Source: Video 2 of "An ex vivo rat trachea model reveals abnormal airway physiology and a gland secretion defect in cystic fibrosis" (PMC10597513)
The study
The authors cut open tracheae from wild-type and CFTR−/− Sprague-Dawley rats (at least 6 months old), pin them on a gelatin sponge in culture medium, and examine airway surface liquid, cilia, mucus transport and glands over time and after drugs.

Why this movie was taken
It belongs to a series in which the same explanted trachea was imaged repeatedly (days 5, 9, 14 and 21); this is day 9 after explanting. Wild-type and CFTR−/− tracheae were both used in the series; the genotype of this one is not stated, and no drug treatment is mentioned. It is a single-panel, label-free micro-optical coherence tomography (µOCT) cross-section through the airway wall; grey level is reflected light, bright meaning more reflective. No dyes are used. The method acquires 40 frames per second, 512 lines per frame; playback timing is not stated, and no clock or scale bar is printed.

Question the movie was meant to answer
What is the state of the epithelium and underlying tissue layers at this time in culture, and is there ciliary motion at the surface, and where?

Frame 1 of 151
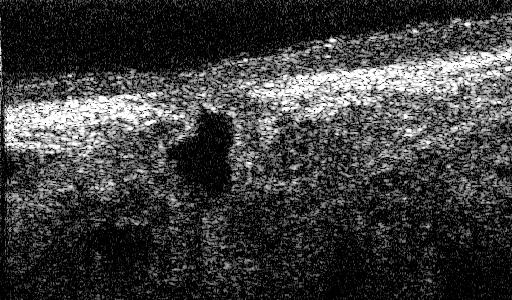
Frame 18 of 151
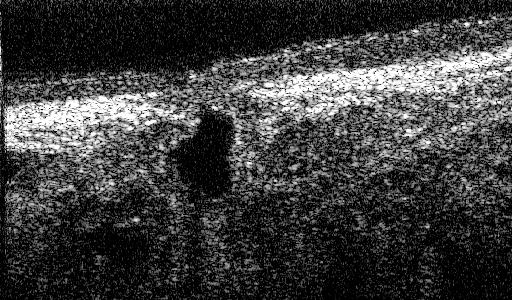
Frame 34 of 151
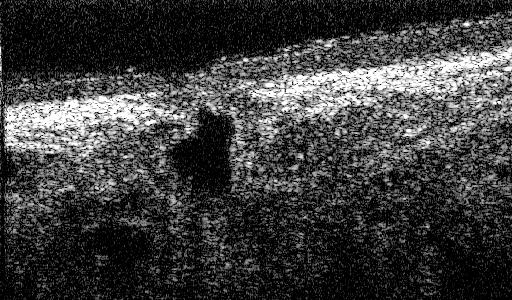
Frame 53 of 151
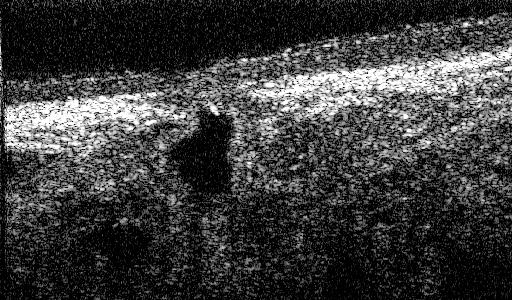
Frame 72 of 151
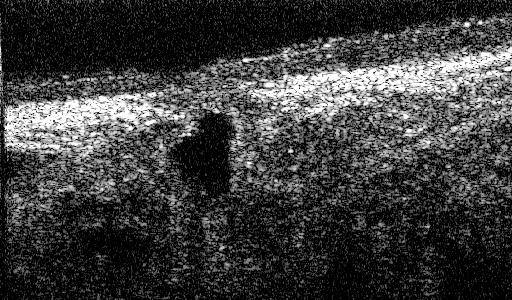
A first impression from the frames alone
A motile, probably ciliated passage seems to join a fluid-filled submucosal cavity to the lumen, with motion also along much of the cavity wall. Seen: the strip, roof, straight wall and side-lobe shoulder renew their pattern rapidly throughout, while lamina propria of similar brightness stays fixed. The bright matrix is interrupted exactly there, and the epithelium dips above it. Established: ciliated ducts are typical of airway submucosal glands. Inference: what looks like a solid roof in a still is a ciliated duct throat, open and active at day 9. Motion over so much of the cavity wall is more than a short collecting-duct segment would need, so a dilated ciliated duct or a ciliated cyst remains possible. If it is an open duct, the explant would allow clearance at the gland mouth to be watched without any label.

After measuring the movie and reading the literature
Beating cilia seem to line one gland duct
At one site in a rat windpipe kept alive for nine days, the tissue strip above a buried dark cavity, and about a third of the sampled cavity wall, flickers at an apparent 16 to 20 cycles per second while the tissue around stays still, as beating cilia in a gland duct would; whether the duct is open to the airway was not shown.

Airway glands empty through a duct. In humans and mice its lining can carry motile cilia; in pigs, cilia stop near the mouth. I found no paper that watched them beat inside a rat duct.

Three limits first. No stain or volume exists for this site; the tone does not pass threshold at the surface over the dip (0 of 8 tiles); and no other movie repeats it (0 of 4).

In this day-9 explant a dark cavity lies under a gap in the bright lamina propria, with a dip in the epithelium above. The strip between them looks solid in stills, yet keeps only 17-31% of its speckle pattern, against 61-78% in connective tissue. That alone is weak: ordinary epithelium and cavity rims in S4 do likewise. Rhythm is stronger evidence. In tiles judged against 400 matrix tiles, 6 of 7 strip tiles oscillate at 19.1-19.9 Hz and 11 of 35 wall tiles at 16.2-19.3 Hz; no matrix tile exceeds threshold in that band. Fifteen of those 17 hold in both halves of the movie. Two thirds of wall tiles show no significant tone, so the first reader's "much of the wall" is too wide. Two S4 cavities give 0 of 57 rim tiles, although S4 surface tiles do respond.

Artefacts were checked. The tissue vibrates at 4.8 and 6.6-6.9 Hz, not at patch frequencies. Surface cilia can stamp their rhythm on deeper light, but no surface tile carries 16-20 Hz, and tissue above the straight wall and lobe is silent. Half-frequency power is nearly absent in all 17 tiles (1.49 at most), so doubling of a slower beat is unlikely. Rates near 20 Hz may be folded.

The best reading is beating cilia in a gland duct's throat and part of its widened wall. The paper's Fig 4B duct has the same dip and grey gap. A ciliated cyst remains possible: these rats were at least six months old, and ageing mice form ciliated gland-like structures. Cilia, gland identity, fluid and an open path are all inferred. A buried S1 patch at 3.7-4 Hz is not a repeat, because tissue above shares its rhythm.

The paper prints this field unlabelled and maps motion only on the surface. Closest is earlier µOCT of gland ducts and mucus leaving one. What is left as new is motion inside the structure, perhaps faster than the surface (6 of 54 surface tiles, 7.4-13.2 Hz; paper about 8-11 Hz), at one site. Faster imaging, a volume and acetylated tubulin staining would settle it.

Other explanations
(1) Ciliated cyst or age-related gland-like structure budding from the surface (about 20%). Rats were at least 6 months old; in mice such structures contain ciliated cells, lack ciliated ducts, and may discharge directly into the lumen. A narrow ciliated throat favours a duct; the missing tone at the surface favours neither. Histology needed.
(2) Surface cilia imprinting their rhythm on light going deeper. Real in these data and the likely cause of part of the S1 patch. Here no surface tile carries 16-20 Hz, tissue above the straight wall is silent (0.97-1.4 to y=124; wall 8.3), and the lobe's 16 Hz tone begins below tissue at 0.9-1.3. Less than 5% for strip, straight wall and lobe; possible for lower-left spots under the lobe.
(3) Stage or scanner vibration, about 5%. Matrix moves mainly at 4.8 and 6.6-6.9 Hz; its largest 15-20 Hz displacement is 10.1 x median at 17.5 Hz. S9 has a whole-tissue 19.9 Hz shift, shared by its matrix; here matrix has 0 of 400 tiles.
(4) Frequency doubling of 8-10 Hz beating, about 10%. Half-frequency power is at most 1.49 in all 17 strip and wall tiles tested, 1.3 or less in 16. Affects the rate, not the motion.
(5) Blood vessel, less than 3%: excised tissue, narrow local tones.
(6) Brownian movement of mucus or debris: explains speckle loss, not tones; may add to it.

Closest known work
Nearest: PMC3553101 (opened at passages): same µOCT method; gland ducts in human and pig trachea, mucus leaving one duct, surface beat frequency. The passages read give no ciliary motion inside a duct or cavity. New here: a local 16-20 Hz tone within such a structure, one site.
PMC8794846 (opened at passages): ciliated cells in human gland ducts; in pigs none in the cuboidal duct, only where surface epithelium dips into its mouth. Fixed tissue; no rat, no beating in the passages.
PMC3968161 (opened at passages): mouse gland ducts lined by multiciliated cells; age-related cyst-like structures contain ciliated cells. Histology.
PMC4538602 (abstract only): OCT maps of beat frequency through tissue in mouse oviduct.
PMC10597513 (source, opened).

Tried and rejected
Direction of beating or transport from neighbour phase: coherence at 4 px spacing is at most 0.27, no direction claimed. Surface 5-7 Hz peaks as cilia: confounded by tissue vibration. Speckle loss as proof of cilia: S4 rims and ordinary epithelium also lose it. S9 matrix at 19-20 Hz as a repeat: whole-tissue shift. S1 patch as a repeat: tissue above shares its tone. Tone continuous to the luminal surface: 0 of 8 tiles. Rim of the deeper dark spot: no clear tone (1.2).

